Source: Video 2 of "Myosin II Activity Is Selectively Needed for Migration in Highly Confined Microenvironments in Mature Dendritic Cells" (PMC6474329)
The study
The authors film mature mouse dendritic cells (bone marrow-derived, activated with LPS) in ear explants, collagen gels and microfabricated channels, and test what the motor protein myosin II does in their migration.

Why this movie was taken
It compares spontaneous migration in straight, fibronectin-coated PDMS channels, all 4 µm high but of two widths, 8 µm and 3 µm. Top row: control cells. Bottom row: cells in 50 µM blebbistatin, a myosin II inhibitor. One width is in the left column and the other in the right. The caption says left is 8 µm and right is 3 µm, but the channel spacing and cell shapes in the frames suggest the reverse, so treat the column widths as unsure. The channels run horizontally. Phase contrast, 10X objective, no fluorescent marker. One image every 2 min; the clock (h:min) runs from 00:00 to 03:58. No scale bar.

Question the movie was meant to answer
How do the cells move in channels of each width, with and without the inhibitor?

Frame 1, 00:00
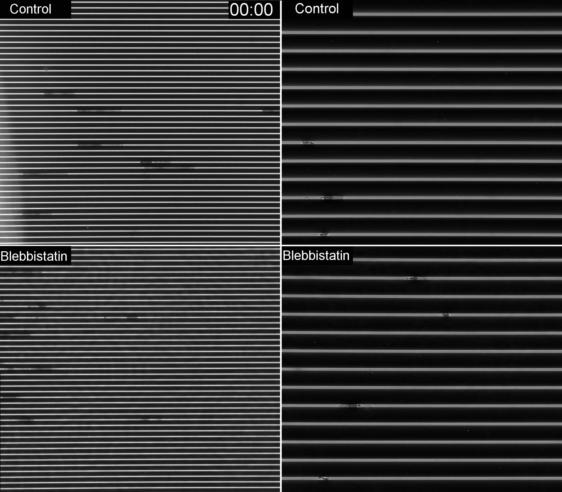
Mature dendritic cells crawl along adhesive microchannels here, a stripped-down version of the tight tissue spaces they pass through on their way to lymph nodes. LPS activation makes these cells fast migrants. In other work, Arp2/3 restrains dendritic-cell speed in channels, while the formin mDia1 supports a fast mode by acting on an actin pool at the rear (PMC9581539). Myosin II also concentrates at the rear and sets speed, but reports differ on the nucleus: contraction is said to push it through narrow gaps (PMC11970720), yet immature dendritic cells pass 2 µm constrictions as often without myosin II (PMC4796365). Fibronectin offers integrins a foothold, but confining walls also let cells push by friction with little adhesion. Blebbistatin holds myosin II in a state that binds actin weakly, so the lower row tests how much contractility matters at each degree of confinement.

At time zero, a few cells already occupy channels in all four conditions. Controls in the closely spaced channels are drawn out into long, dark bodies, several near the bright region at one end, which is probably the loading area. Cells in the widely spaced channels are short and compact, and the strips they sit on look about twice as wide. Both suggest that the closely spaced channels are the narrower 3 µm ones, where a cell's volume must spread lengthwise. Several inhibited cells there also look elongated, so confinement can impose that shape without full myosin II activity. One frame cannot show speed, direction or polarity.

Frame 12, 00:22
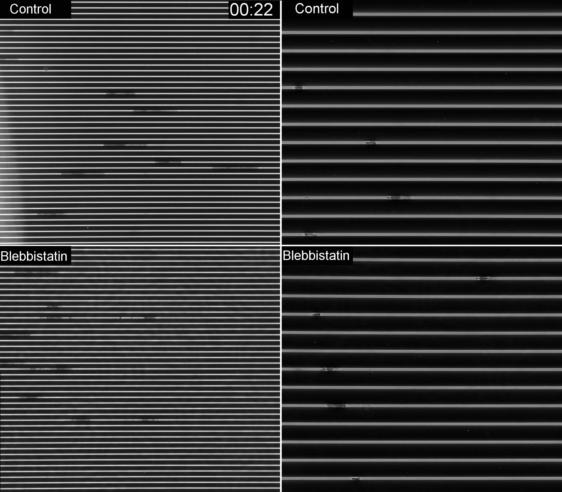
Confinement now separates the two groups: myosin II inhibition appears to cost the cells most in the close-set channels. All the controls that can be followed there glide away from the bright end, which supports its reading as the loading area. The fastest cover one to two body lengths in 22 min, while a few lag, and each keeps nearly its starting length, so tail retraction is matching front advance. Blebbistatin cells in the same channels vary more. Two travel about as far as fast controls, most creep a shorter distance, and two barely move. The clearly outlined ones also nearly keep their length, so front and rear are slowed together; probably actin polymerisation still drives them, but with less net propulsion.

In the wide channels, inhibited cells show no such deficit. One matches the two fast controls, and another runs the opposite way about twice as far. Slow or backward-drifting cells occur in both treatments, and a new cell enters in each. With so few cells, this is a trend; uneven drug exposure or cell state could contribute.

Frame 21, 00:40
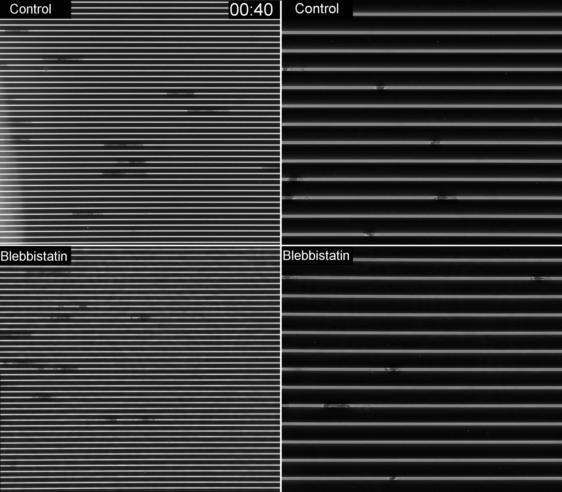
Without myosin II activity, cells in the close-set channels still fall behind: the best advances about half as far as the fastest control, most creep, and several barely move or drift back. Controls there are not uniformly persistent, though. Five established cells keep advancing and others enter from the bright end, but one stays in place and another pauses, then glides backward with little change in length. That reversal suggests its front and rear swapped roles, probably by relocating actin assembly and contractility, since no barrier is visible.

In the wide channels, two inhibited cells move about as far as typical controls and a third lags somewhat, so cells here can move well without strong contractility, probably by actin-driven protrusion. One inhibited cell stays put, and a newcomer runs up behind it and stops on reaching it. Probably the stationary cell blocks its path, so that stop need not reflect a motor defect. The inhibited cell moving backward disappears toward the entry end, probably having left the field.

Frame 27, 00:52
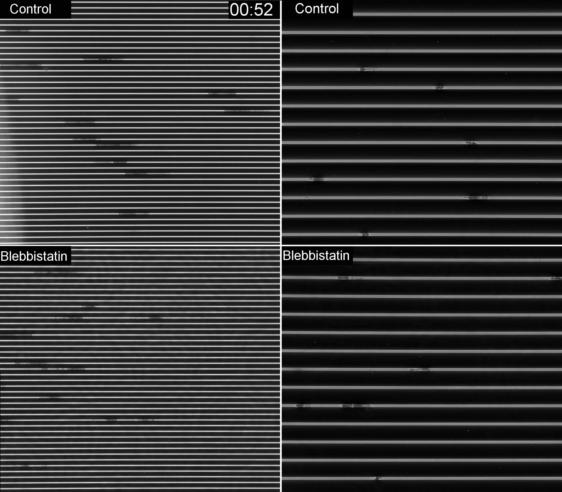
Myosin II activity matters most where cells are squeezed along their whole length: in the close-set channels two newly entered controls cover two body lengths or more in 12 min, while inhibited cells creep by a fraction of one or stay put. Control motility remains mixed. The reversed cell keeps backing up, and a neighbour drifts the same way. One inhibited cell shortens as its trailing part draws up faster than its front advances (unless this is two cells closing together), so some rear retraction probably persists without full contractility, through adhesion release or membrane tension.

In the wide channels, the fastest cell is a small control that has just entered. An inhibited newcomer covers about two-thirds of its distance, nearly matching the next control, while other inhibited cells move more slowly and one drifts back, so the drug may carry a modest cost here too. One control retreats and then advances again, which suggests unstable polarity. The previously stationary inhibited cell now moves on with its follower against it, and a third cell trails behind them, so that block was temporary. Contact or pushing could have helped, but spontaneous repolarisation is equally possible.

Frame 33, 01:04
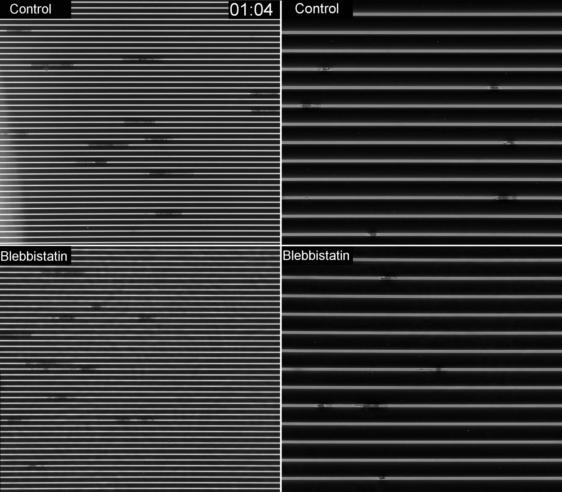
Myosin II activity again sets the pace under tight confinement. In the close-set channels, the two fastest controls advance about two to three body lengths in 12 min, whereas inhibited cells creep by a fraction of their length, stay put or drift back slightly. One fast control passes a neighbour backing up in the adjacent channel, so their opposing polarities are probably set within each cell rather than by a shared gradient. Two of the earliest controls reach the far end and begin to leave the field, still moving steadily; such long traverses need the rear to keep clearing as fast as the front extends.

In the wide channels, three controls advance steadily, but the recent fast newcomer pauses and then runs back, and another backs out through the entry side. One inhibited cell keeps pace with the forward controls. The touching pair, the cell trailing it and one more advance about half as far or less, and one barely moves. This weakens the early impression that inhibition costs nothing here: contractility may aid speed at both widths, but cells compensate better when they are less squeezed, probably through actin-driven protrusion.

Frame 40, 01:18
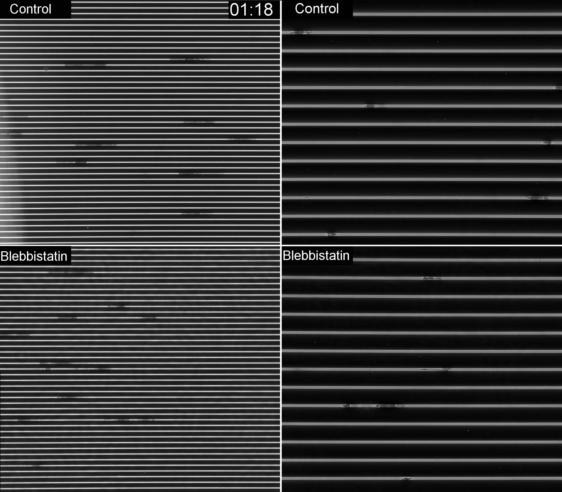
Contractile cells again set the pace in the close-set channels, and the gap is widening. The fastest control travels about three body lengths in 14 min and another about two; most other forward movers cover roughly one, and two have left at the far end. The best inhibited cells manage about one of their own shorter body lengths, only a quarter of the fastest control's distance, while the rest creep or stay put. The longest of them creeps without stretching, so front and rear advance slowly together, as if overall propulsion, not just tail release, were weakened.

Control polarity remains unstable: two close-set controls keep backing up and another near the entry disappears. In the wide channels, one control backs out and another retreats as fast as some others advance, which favours active repolarisation over slippage.

Inhibited wide-channel cells all move forward. The best outpaces two controls but not the fastest pair, and one barely moves, trailing a thin extension that may be a poorly retracted tail. The touching pair advances as a unit while the cell trailing it gains ground, so the trailing cell is not what pushes the pair along; pushing within the pair stays possible.

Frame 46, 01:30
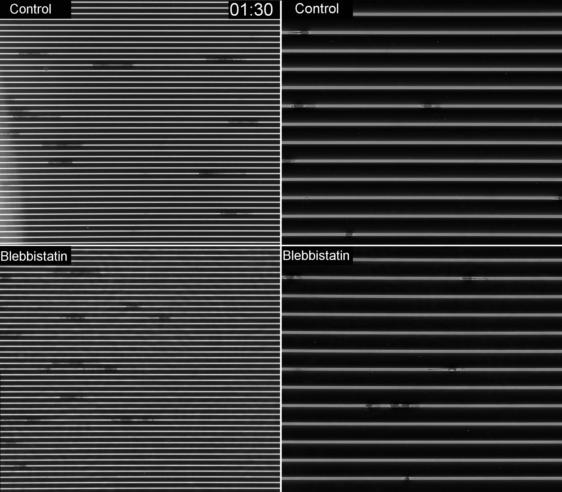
Without full myosin II activity, cells in the close-set channels can move either way but stay slow in both. The best inhibited cells advance about one of their short body lengths in 12 min, roughly a third of the fastest control's distance, and two barely move. One near the entry moves backward almost as far, and another slips toward the entry edge. Front-rear polarity can probably still form or switch under the drug, so speed seems more affected than choice of direction.

The controls in these channels mostly glide forward at nearly constant length, so their rears keep pace with their fronts. One long-reversed control retreats as fast as typical forward movers, while its slower neighbour continues backing up.

In the wide channels, one control is again fastest, but the best inhibited cell covers about two-thirds of its distance and beats the other trackable controls. The third cell still closes on the touching pair ahead of it, while two inhibited cells make little headway, one still trailing its thin extension. This supports better compensation, probably by actin-driven protrusion, where squeezing is milder.

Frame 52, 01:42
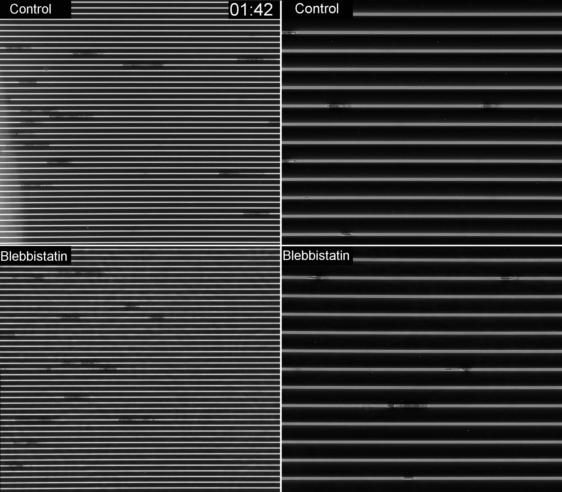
Under tight confinement, myosin II-competent cells keep making long, sustained advances that inhibited cells rarely match. The fastest close-set control travels nearly two body lengths in 12 min, and most other forward movers cover half a length or more. Several others come into view near the entry. Control polarity still varies: the long-reversed cell shortens as it backs up, so its trailing end is catching its leading end, while the former retreater beside it has almost stalled.

Inhibited close-set cells already inside the channels mostly creep, stall or drift slightly back. The exceptions are two near the entry that advance well, so the drug does not abolish entry or movement.

In the wide channels, the best inhibited cell again covers about two-thirds of the fastest control's distance, and the third cell has virtually caught the touching pair. The cell with the thin tail draws it in faster than its front advances, so my “poorly retracted” reading was too strong. Probably adhesion release or membrane tension supplements any residual contractility.

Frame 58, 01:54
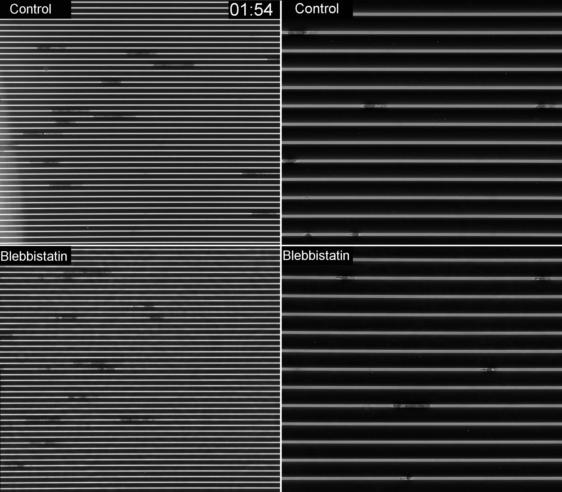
Myosin II-competent cells show their highest speed so far under tight confinement. A recent arrival in the close-set channels advances more than four of its short body lengths in 12 min, roughly doubling its pace within the first few minutes while keeping its length. Its rear must clear as fast as its front extends, probably through contractility coupled to actin assembly. Most other controls glide between about half a length and nearly two, but one near the entry backs out and another stalls before retreating, so polarity stays unstable.

Inhibited close-set cells reach at best about a third of the fastest control's distance; most creep or stay put.

In the wide channels, the best inhibited cell again makes nearly two-thirds of the fastest control's distance and matches another control. The thin-tailed cell compacts as its rear catches up, so retraction persists under the drug. The former blocker and the two cells behind it, now all in contact, barely move, perhaps through mutual obstruction. One control backs up, then runs forward past its starting point with no visible barrier, favouring spontaneous repolarisation.

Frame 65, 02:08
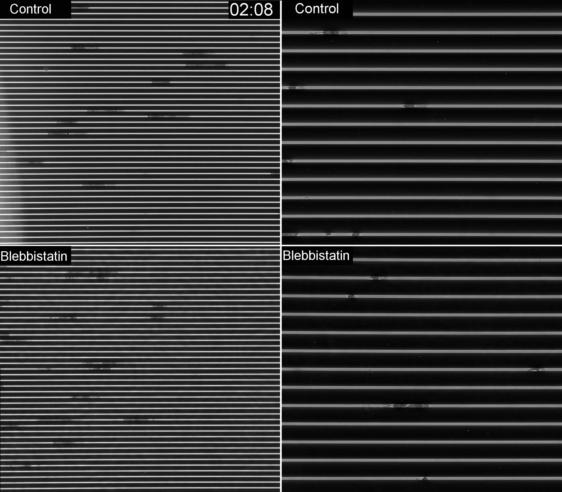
Width now decides how much losing myosin II activity costs. In the wide channels, the fastest cell in any condition is an inhibited newcomer: a compact cell that enters around 02:02 and runs at more than twice the average speed of the best close-set control. Another inhibited cell slightly outpaces the best trackable wide control. My suggestion at 01:04 that contractility aids speed at both widths therefore looks weaker; when squeezing is mild, actin-driven protrusion can probably suffice. The touching group of inhibited cells stays stalled.

In the close-set channels, most controls glide about one to two body lengths at nearly constant length and others leave at the far end, although one stalls and another backs up. Inhibited cells mostly creep, but not all: a compact one that entered about half an hour earlier advances more than two of its short body lengths, nearly two-thirds of the fastest control's distance. The deficit is therefore strong in typical cells but not absolute.

Two wide-channel controls converge as the leader reverses and the follower advances, then separate soon after near-contact. Contact-triggered repolarisation is possible, but spontaneous reversals are common here.

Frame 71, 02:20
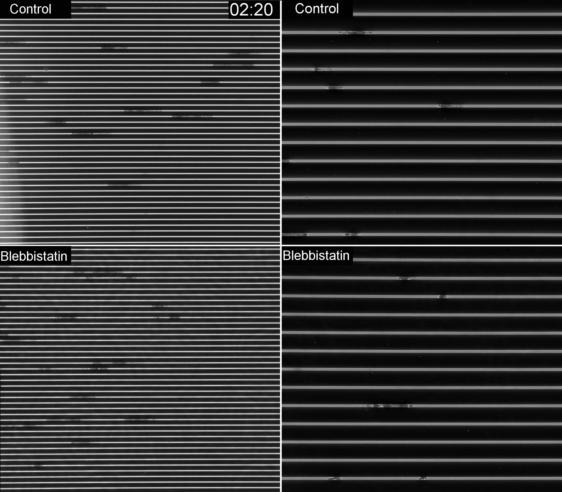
Inhibited cells again move fastest where squeezing is mild. The compact newcomer keeps running at an even pace in its wide channel, covering more than twice the distance of the best trackable wide control and nearly twice that of the fastest close-set control. Another inhibited cell enters around 02:14 at almost the same pace. Such sustained runs suggest actin-driven protrusion can propel cells here with little contractility, while slow tail release is not limiting. Response varies, though: one inhibited cell barely moves.

The stalled, touching inhibited cells now drift backward together. Mutual obstruction alone doesn't explain that; probably at least one cell repolarised, and adhesion or pushing may couple them.

Under tight confinement, most controls glide about half to nearly three body lengths at steady length, although one reverses slowly and another backs out. Inhibited cells mostly creep or stall. The compact inhibited cell that led before still covers about two of its short lengths, over half the fastest control's distance, and the next best about a third. This fits a contractility requirement that grows with confinement but varies between cells.

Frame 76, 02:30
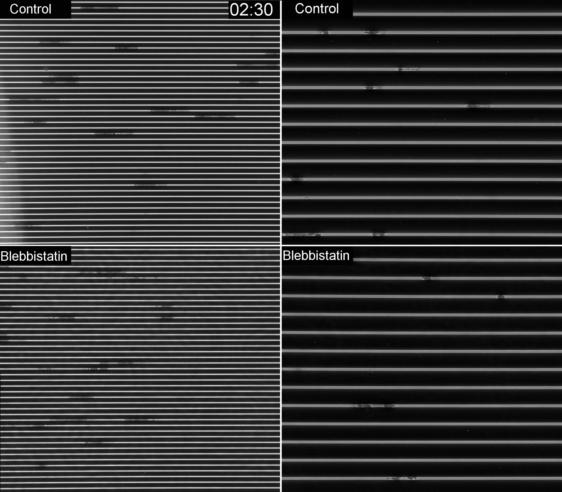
Wide channels let dendritic cells run fast with or without myosin II activity. A compact control that was near the entry now outruns every other cell, covering about 1.4 times the distance of the best inhibited cells before slowing. So the inhibited runners' earlier lead probably reflected variation between cells, not a benefit of the drug. The compact inhibited runner keeps going at a gently declining pace. The other inhibited runner slows as it nears its leader, which has drifted back toward it, and both stall on close approach around 02:28. The older touching group still drifts backward together.

One elongated dark body among the wide-channel controls resolves into two that move apart. These are probably two touching cells that separate with opposite polarity; mature dendritic cells rarely divide.

In the close-set channels, controls mostly glide at steady length by half to two body lengths, though one keeps retreating. Inhibited cells mostly creep or stall, with the clearest advance only about a third of the fastest control's, so the confinement-specific deficit persists.

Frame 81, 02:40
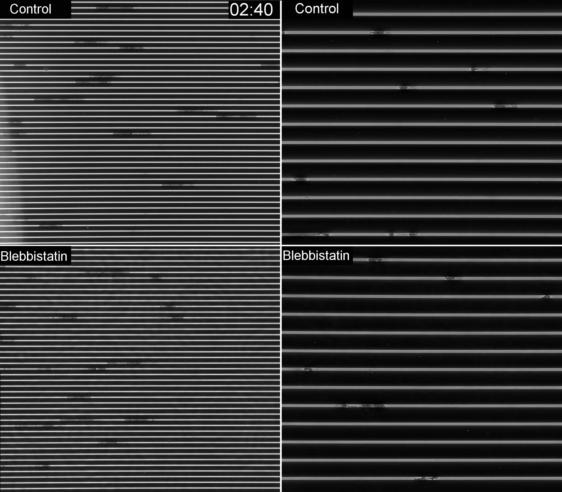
Myosin II-competent cells keep the tight-confinement advantage, though the gap is modest here. The best close-set controls glide about one body length in 10 min with little stretching, and two leave at the far end. One moves back toward the entry, while others come into view there. Inhibited cells mostly creep or hold still. The best covers roughly 40% of the fastest control's distance, so protrusion persists but whole-cell advance is limited.

In the wide channels, a control is fastest again, keeping a fairly even pace. The compact inhibited runner makes about 60% of that distance, slowing as it goes, yet still exceeds every other trackable control. Another inhibited cell enters around 02:32.

The inhibited runner and leader that stalled on close approach now advance together, so contact did not lastingly stop them. The older touching group breaks up around 02:36–02:38: its entry-side cell runs on toward the entry while the rest slow down, so the cells were only loosely coupled. One control body lengthens into two dark parts, front outpacing rear, either a stretched cell with delayed retraction or two cells separating.

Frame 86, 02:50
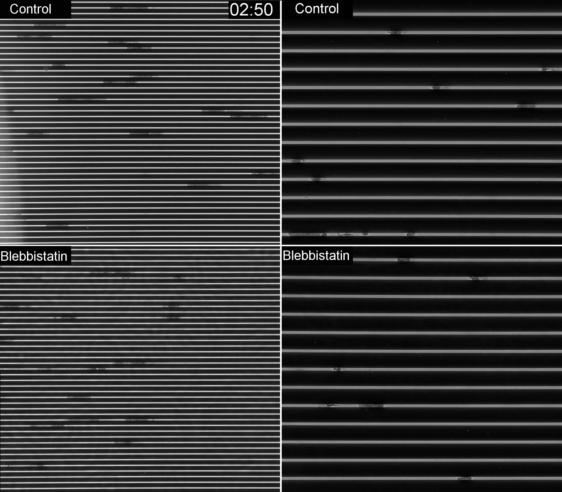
Contractility continues to separate the cells most clearly under tight confinement. Most close-set controls glide by about half to just over one body length in 10 min, and one short cell by about three. One cell appears at the far end around 02:46 and travels back toward the entry, so direction is not imposed by the loading side. Inhibited cells mostly creep or stall. The best covers just over half the fastest control's distance, narrowing the gap at the top while typical cells still lag well behind.

In the wide channels, one control again outruns all others, but four inhibited cells advance about as far as most of the remaining controls. The compact inhibited runner leaves at the far end. One inhibited body gathers its two parts into a compact shape as it advances, either a cell retracting its tail or a pair pressing together. The cell that broke from the touching group keeps retreating, while the elongated remainder stays in place.

In a crowded control channel, two dark bodies converge, then move apart. This favours two repolarising cells over one stretched cell.

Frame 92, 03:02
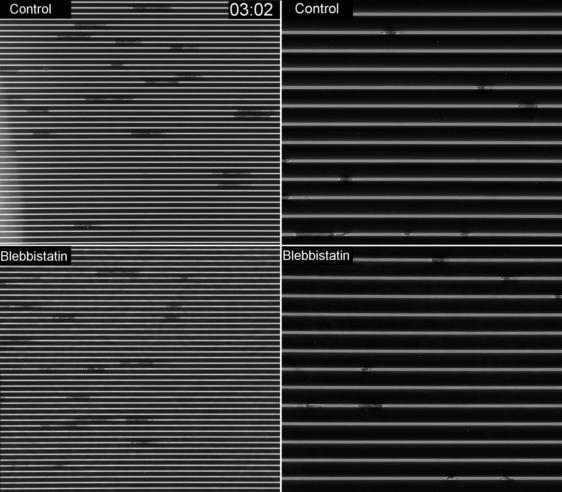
Squeezed dendritic cells with working myosin II keep front and rear moving together. A short close-set control covers about four of its own lengths in 12 min at an even pace, slightly exceeding every wide-channel cell. Most other controls there advance about half to just over one length, though one stalls. The cell that came in from the far end continues backward, passing an oppositely directed cell two channels away, so direction again looks set within each cell. Inhibited close-set cells mostly creep or hold; the best reaches about a third of the fastest control's distance. The compact inhibited cell that had led them turns around near 02:56 and slips back, so reversal is possible under the drug even in a tight channel.

In the wide channels, the best inhibited cell reaches about 80% of the fastest control's distance, and three others match an ordinary forward control; some cells stall or retreat in both treatments. The compact inhibited body from 02:50 splits around 02:54: one part runs forward while the other slips back. That favours two cells pressed together over the tail retraction I considered. Opposite polarities can evidently arise despite inhibition.

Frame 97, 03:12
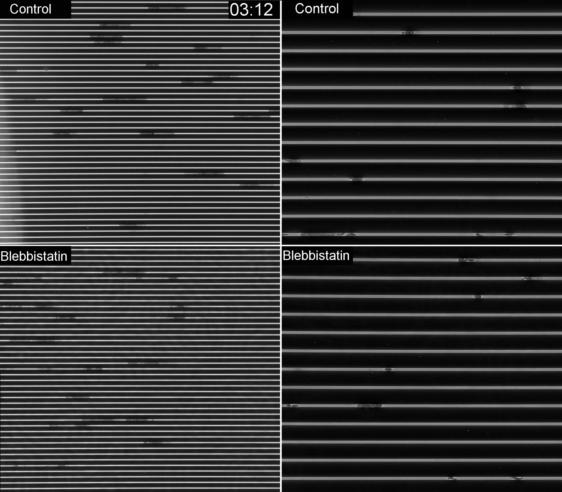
Wide channels again show that dendritic cells can run fast without full myosin II activity. An inhibited cell, just visible at the far end at 03:02, travels toward the entry at a nearly even pace and slightly exceeds the fastest wide-channel control. It stays compact, so its rear keeps up, probably helped by adhesion release. Its direction also shows that polarity can be maintained under the drug without being set by the loading side. Three other inhibited cells advance at about a third of that distance; others stall or drift back. Among controls, a fast follower closes on its slower leader while both advance.

Under tight confinement, several controls cover about one to nearly three body lengths with little change in length. Two in adjacent channels cross in opposite directions, and the cell heading back from the far end continues, again pointing to cell-intrinsic polarity. Inhibited cells mostly creep or stall; the best, near the entry, reaches about half the fastest control's distance. The drug's cost therefore still falls mainly on squeezed cells.

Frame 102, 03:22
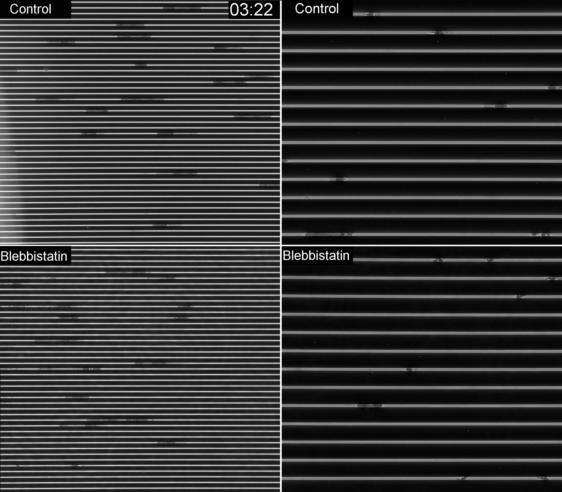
Even with myosin II inhibited, dendritic cells in the wide channels can rebuild polarity quickly. One inhibited cell, apparently the runner from the far end, keeps heading toward the entry until about 03:14, then turns and runs forward at least as fast as the quickest wide control. No barrier is visible, so actin assembly probably relocated without needing strong contractility. Another inhibited body splits around 03:18 into two parts that move oppositely, probably two touching cells separating. Others advance, while one elongated body stalls. Among wide controls, the fast follower nearly catches its still-advancing leader, while three cells retreat.

Under tight confinement, the fastest control is now retreating: after turning back it covers about 1.7 body lengths toward the entry in 10 min without changing length. Most others glide about half to one and a half body lengths forward with little stretching, although one stalls and one from the far end continues back. Inhibited cells mostly creep or stall; the best reaches about half the fastest control's distance, or two-thirds of the best forward control's. One lengthens as its front advances and its rear stays nearly fixed, supporting delayed rear clearance in that cell.

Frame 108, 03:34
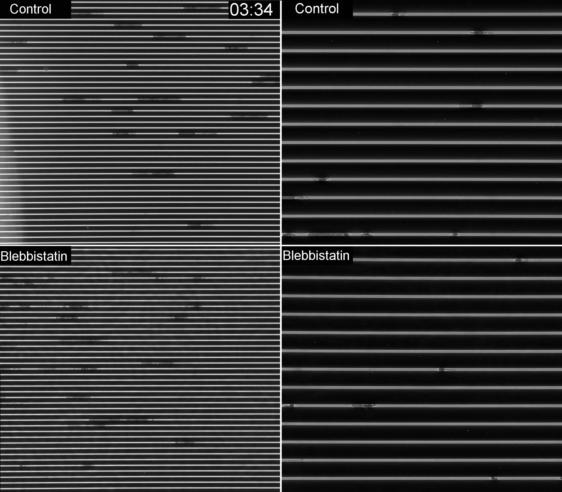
Polarity switches dominate the wide channels, with or without myosin II activity. The fast control follower, nearly in contact with its leader, turns back around 03:22-03:24 and runs farther than any other trackable control while the leader exits. Contact-triggered repolarisation is plausible, though spontaneous reversal remains possible. Among inhibited cells, the pair that split earlier keeps separating, its backward partner running at least as fast as that control until hidden by the label. The elongated inhibited body I called stalled now splits around 03:26, so it was probably two touching cells: one runs toward the entry, the other barely moves. Fast, compact runs again show that motility and polarity can survive inhibition here.

Under tight confinement, most controls glide about half to just over one body length; several retreat, and one retreats nearly two lengths, outpacing every forward mover. Many inhibited cells still creep or stall, but the best, the compact cell that reversed earlier, now runs forward again and covers about two-thirds of the fastest control's distance, and several others advance clearly, so the deficit is partial and varies between cells.

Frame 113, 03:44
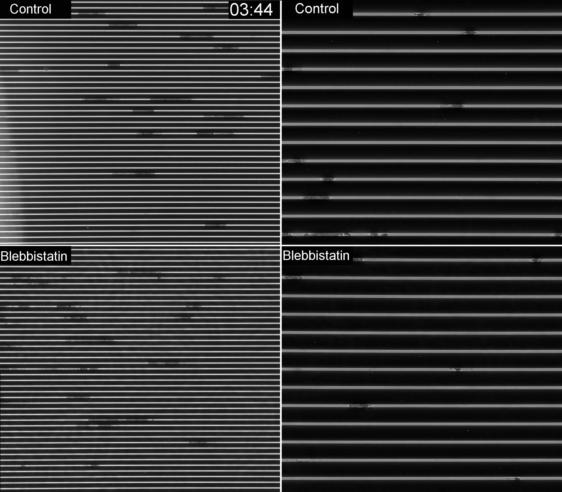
Front-rear polarity stays labile in contractile cells, while inhibited wide-channel cells keep pace with all but one control. That control, the follower that turned back near its leader, sustains its retreat and outruns every other cell, closing on a forward-moving neighbour by 03:44. Holding the new direction for over 20 min suggests a true polarity switch, not a brief recoil. Three inhibited cells advance almost as far as the best ordinary control, and a fourth stays put. The partner that split off toward the entry leaves. A cell reappears beside the label, either the hidden runner having turned or a newcomer.

Under tight confinement, about half the controls glide forward by up to one body length, while several retreat, some just as fast, with lengths little changed. The best inhibited cell again reaches about three-quarters of the fastest control's distance, but most creep or hold still. One lengthens slightly as its front outpaces its rear, consistent with slow rear or nuclear clearance. The squeezed-cell deficit is therefore mainly in typical cells, probably reflecting uneven dependence on contractility or uneven drug effect.

